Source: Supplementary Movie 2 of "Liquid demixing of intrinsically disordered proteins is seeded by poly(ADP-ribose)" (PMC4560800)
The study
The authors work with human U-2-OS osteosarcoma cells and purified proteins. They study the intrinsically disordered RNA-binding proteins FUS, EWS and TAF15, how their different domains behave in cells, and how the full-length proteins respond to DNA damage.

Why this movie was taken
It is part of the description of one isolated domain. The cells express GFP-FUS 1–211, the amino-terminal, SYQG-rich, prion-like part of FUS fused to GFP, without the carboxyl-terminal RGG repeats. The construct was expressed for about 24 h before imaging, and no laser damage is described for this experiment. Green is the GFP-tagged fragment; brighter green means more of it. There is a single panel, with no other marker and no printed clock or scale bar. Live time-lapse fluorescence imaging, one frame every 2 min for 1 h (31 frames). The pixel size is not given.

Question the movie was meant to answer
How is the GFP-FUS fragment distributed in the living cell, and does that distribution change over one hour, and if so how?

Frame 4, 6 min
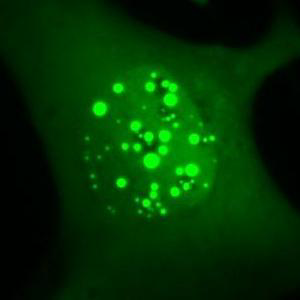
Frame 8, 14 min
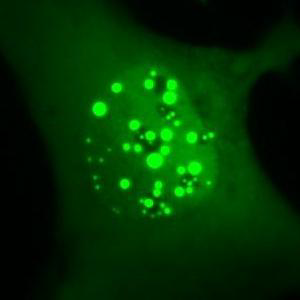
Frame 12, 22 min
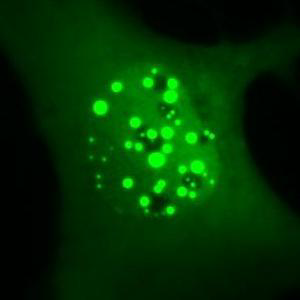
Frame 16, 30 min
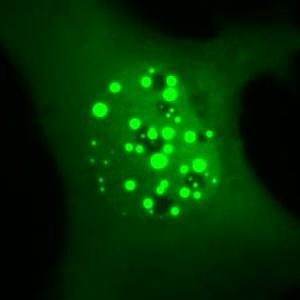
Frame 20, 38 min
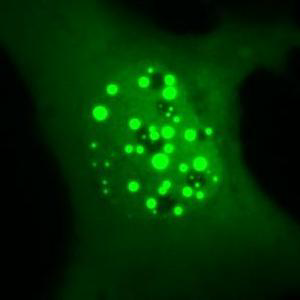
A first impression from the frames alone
Condensates line the rims of fragment-poor compartments, and several fusions happen along those rims. Seen: most dark patches have condensates at their edges. The two right-edge foci come together beside a small dark patch and join at 24-26 min, the central body that changes partners moves along the rim of the central patch at 38-46 min, and foci at the bottom patch move to its edge or merge. Inference: the patches may be nucleoli, with the condensates partly wetting their surfaces. Surface-guided sliding would bring droplets together more often than movement through chromatin, so the dark bodies could direct where coarsening occurs. The notes mention nearby foci but not this possible guiding role.

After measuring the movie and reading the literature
Droplets uncover dark nuclear bodies as they merge
In one living cell, droplets of a FUS protein fragment begin the hour lying over six dark areas of the nucleus, probably nucleoli, and as droplets merge those areas become uncovered; that the droplets cling to the edges, or that the edges cause the merging, is not shown.

The boldest part of the first reading, that dark bodies direct where droplets fuse, cannot be tested here and what bears on it does not help it. About nine fusions can be followed by eye, all within about 10 px of a dark patch. But 29 of 35 close droplet pairs were already within 4 px of a patch at the start, so fusions had to happen there. Outward motion was no larger than from random centres. Comparing rates would need a nucleolar marker, depth, and cells with pairs elsewhere.

The milder claim, that droplets line the rims, is partly right. At 60 min there are 15 contacts against 8-9 expected, but the excess comes from two of six patches and vanishes if the outlines are shrunk by one pixel. The share of rim occupied is not raised. Contact angles were not measured, so wetting is an idea only.

What is well supported, in this one cell, is that the dark bodies become uncovered. The six patches keep fixed places once nuclear rotation is removed. They are not halos, and large droplets stay in focus. At 0 min droplets cover 30% of the area that will later be dark; this falls to 8% at 38 min and 2% at 60 min. Positions just as bare at the end had about a quarter of that cover at the start (0.42 +/- 0.23 against 1.71). All six patches lie above their null mean, though only three or four do so convincingly alone. The summed result survives another droplet threshold, shrunken outlines and removal of the two strongest patches. It is seen most clearly at the bottom between 14 and 22 min, in the centre, and at the lower right.

The bodies are probably nucleoli. There is no marker in this movie, but in all four fixed-cell panels of Supplementary Fig. 4d-g the authors mark nucleoli as fragment-poor holes. Holes left by merging droplets are less likely, because a soluble fragment should refill them and the bottom patch stays darker than cytoplasm. A single plane cannot tell droplets inside a body from droplets above it.

The named events are real: the right-edge pair is one body at 26 min, and the central body changes partners and is fused by 56 min. The paper shows the central patch opening in its Fig. 3g inset without comment. Nearest besides it is multiphase wetting of nucleoli (PMC12717012). What remains new is the measured uncovering, in one cell.

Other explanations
1. Crowding alone explains the fusions: most close pairs (29 of 35) already lay near a patch. Not excluded for the fusion claim, about 65%. It does not by itself explain the excess initial cover, which stays against a null within 40 px.

2. The patches are holes left by merging droplets. For: they open as droplets merge, and most were not resolved at 0 min. Against: a soluble fragment should refill an open hole, yet the bottom patch stays darker than cytoplasm for about 40 min; small dark gaps are present in the top and lower-right sites in the first frames. About 15-20%.

3. Droplets lie above or below the bodies and only project onto them. One plane; not excluded, about 40% as part of the explanation. It would leave 'uncovered in projection' true but remove 'inside' and 'rim'.

4. Focus, halo, bleaching or display scaling. Against: steady edge sharpness, no halo, frame mean changing under 5%. About 7%. A small focus change could add to the early loss of tiny foci; saturated cores prevented mass measurements.

5. Outlines set by droplet glow. This probably produces part of the late rim contact, since a 1 px shrink removes it. The initial-cover result survives the same shrink.

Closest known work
Nearest opened: PMC4560800 (source, opened). Same movie, fusion, fission and nucleoli as fragment-poor holes; left as new: the measured uncovering of the dark bodies.
PMC12717012 (opened at passages): nucleoli and heterochromatin as partly wetting condensates, live in Drosophila with a wetting model. Same physical idea; different phases, no FUS droplets; wetting was not measured here.
PMC11574006 (opened at passages): FUS-N Corelet droplets as probes of chromatin mechanics, and coalescence of nucleoli and speckles in confined migration. Passages read do not place FUS droplets at nucleolar rims.
PMC10850361 (opened at passages): FET prion-like domain condensates; notes that the nuclear environment may affect coarsening; word search gave no nucleolar discussion.
PMC8613291 (search opening only): chromatin slows coalescence of nucleoli themselves.
My searches of open-access titles and abstracts found no report of prion-like-domain droplets covering and then uncovering nucleoli; full texts were mostly not searched.

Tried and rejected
Late rim contact as evidence of lining: not robust, carried by 2 of 6 patches and lost after a 1 px shrink. Rim-occupied fraction: no excess. Outward motion: within the null, inward at one patch. Automatic track ends as fusion counts: touching pairs flicker between one and two objects, so fusions were read from registered montages. Fusion rate at rims versus elsewhere: not testable, only 6 of 35 close pairs lay away from patches. Halo or defocus as the source of the patches: not supported. Null matched for late contacts: too few placements at the lower-right patch.

